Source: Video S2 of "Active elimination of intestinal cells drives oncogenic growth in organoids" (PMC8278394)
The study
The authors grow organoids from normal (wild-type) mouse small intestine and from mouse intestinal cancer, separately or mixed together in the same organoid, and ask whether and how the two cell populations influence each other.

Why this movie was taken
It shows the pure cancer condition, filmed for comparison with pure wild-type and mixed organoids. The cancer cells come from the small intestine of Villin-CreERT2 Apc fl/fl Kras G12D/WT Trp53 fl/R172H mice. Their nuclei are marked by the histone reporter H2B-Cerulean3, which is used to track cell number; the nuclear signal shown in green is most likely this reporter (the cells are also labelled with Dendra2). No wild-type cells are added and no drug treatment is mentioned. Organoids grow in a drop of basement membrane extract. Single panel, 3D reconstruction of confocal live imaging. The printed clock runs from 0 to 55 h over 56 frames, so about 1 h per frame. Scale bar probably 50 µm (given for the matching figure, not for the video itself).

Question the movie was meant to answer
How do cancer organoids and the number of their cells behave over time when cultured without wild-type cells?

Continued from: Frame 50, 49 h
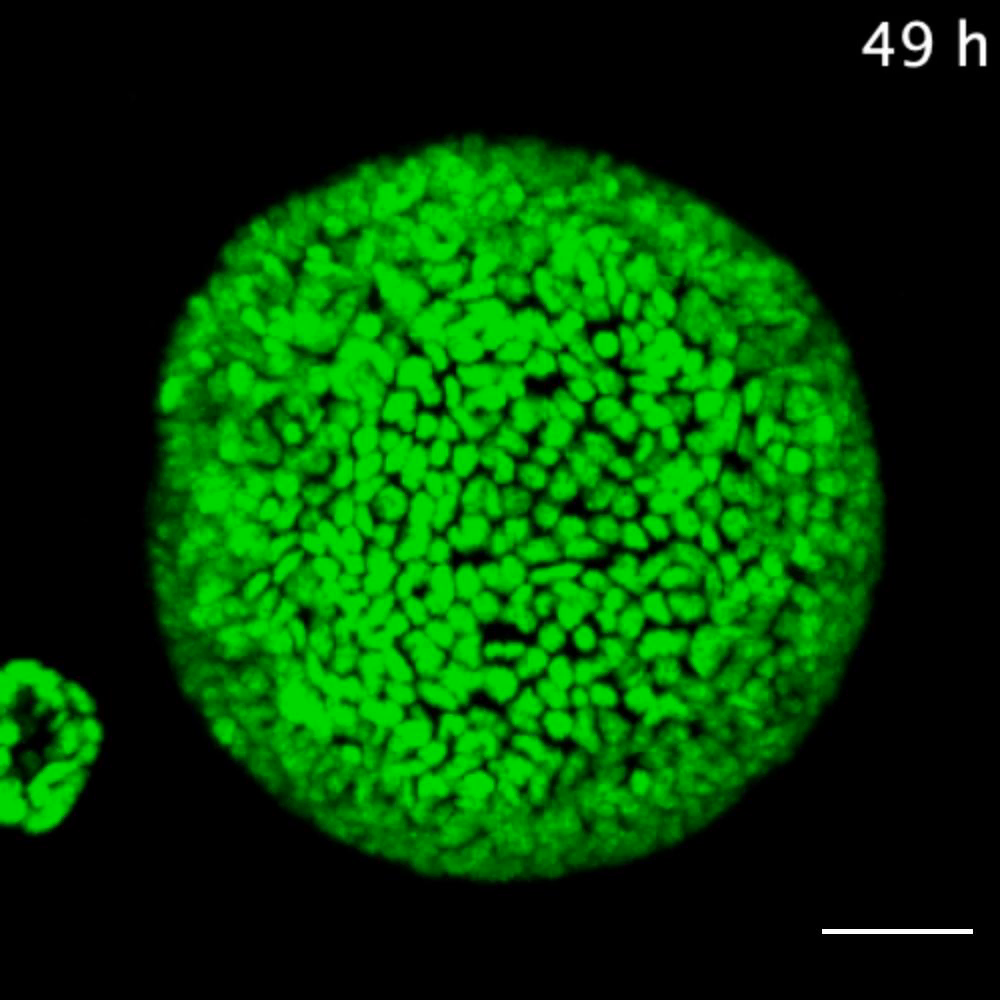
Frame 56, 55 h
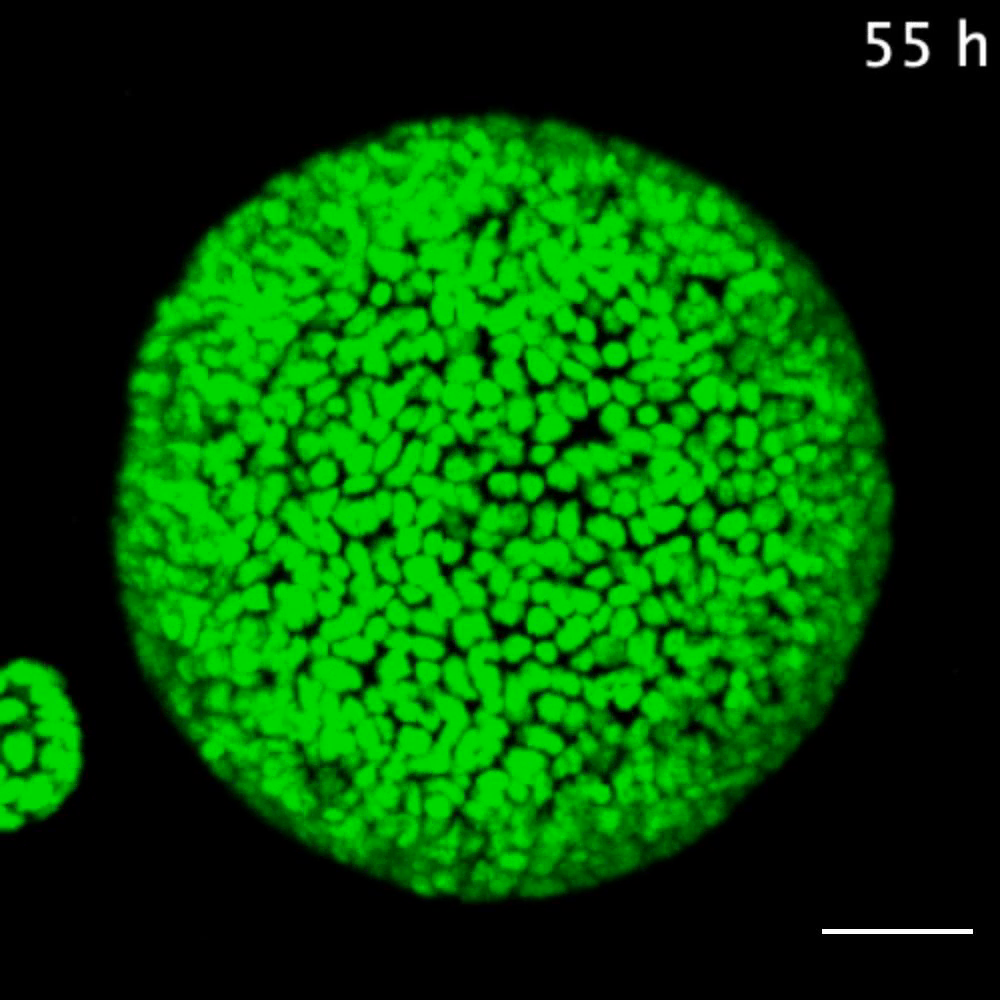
The cancer population ends the movie still expanding, with no plateau at 55 h. If the bar is 50 µm, mean cyst diameter rises steadily from about 248 to 261 µm. That adds about 11% surface in 6 h, or 1.7% per hour, a little below the 2% per hour of the previous interval but above the 1.3% at 28–42 h. Nuclear density on the facing wall stays about constant, so new cells now just cover the new area.

The plate seen at 49 h is lost among ordinary nuclei by 51 h, consistent with a finished division. A dense bar in a clearing at 52 h is probably another metaphase. No wave of fragmentation or lasting bud appears, though most of the nuclear signal is at the display limit and scattered deaths or divisions could be missed. Over 55 h surface has grown about 3.7-fold with density about doubled, so these cells multiply roughly sevenfold without wild-type neighbours; whether neighbours alter that rate needs the other conditions.

The small cyst stays about 60 µm tall. Nuclei cover its face again by 50–51 h, so the clear centre at 49 h probably reflected tilt more than a newly opened lumen. The central nucleus at 55 h could lie in the wall or be shed.

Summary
The cancer cells form a closed, probably fluid-filled epithelial cyst that keeps growing by dividing within its own wall. The H2B reporter shows chromatin only, so lumen and cell shapes are inferred. At 0 h the nuclei are spaced out and flattened along the rim, as in a stretched sheet about 135–140 µm across (if the bar is 50 µm). Mitotic figures appear through most of the movie, including separating chromatin bars at 14 h. Nuclear density on the facing wall rises from about 14 h, climbs most steeply between 28 and 42 h, and then levels off at about twice its starting value. Surface gain slows from about 40% in the first 7 h to 9–10% per 7 h at 28–42 h, then recovers to about 15% and 11% (the last in 6 h). By 55 h the cyst is about 261 µm across, with rounder, tightly packed nuclei. No crypt-like bud lasts, whereas the wild-type organoid in the companion movie buds within the same time. Apc-deficient tumour organoids are known to form cysts without crypts (PMC7860127), although this movie does not test the mutations. No wave of fragmented nuclei appears, but nuclei become so bright that single deaths could be missed late. The small cyst also grows and divides, with metaphase-like plates at 17 and 30 h.

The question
The movie largely answers this for one organoid. Cancer organoids without wild-type cells expand throughout, with no plateau: compare 0, 28 and 55 h. Surface grows about 3.7-fold while density on the face about doubles, implying a roughly sevenfold rise in cell number and a net doubling time near 20 h. Divisions such as that at 14 h identify proliferation as a source. The number remains an estimate, because nuclei were counted only on the facing wall and overlap or merge late on. Only one complete cyst is shown, and the second leaves the field. Whether wild-type cells change this growth needs counts from mixed cultures.

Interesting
1. The wall changes from a stretched sheet to a crowded epithelium while the cyst still expands; rim nuclei lose most of their flattening between about 23 and 30 h. Division may outpace lumen filling, so pressure no longer flattens the cells. The nuclear change is clear; taller cells are probable. Membrane labelling, with lumen drainage or blocked fluid secretion, would test this.

2. Surface growth is slowest at 28–42 h, exactly when nuclei crowd fastest, and crowding stops once expansion picks up again. This suggests that lumen filling or the matrix, more than division, set the pace of expansion. Confidence is moderate to low, since this is one cyst. Lumen volume and nuclear counts across many cysts, in matrices of different stiffness, would separate these.

3. The small cyst roughly doubles its height, from about 26–29 to 60 µm, close to the twofold increase in the large cyst's diameter. It is already about a third taller by 21 h, so it shows no clear delay. Growth rate may therefore depend little on starting cell number, although one cropped cyst is weak evidence. Tracking cysts seeded at defined cell numbers, with a cell-cycle reporter, would test it.

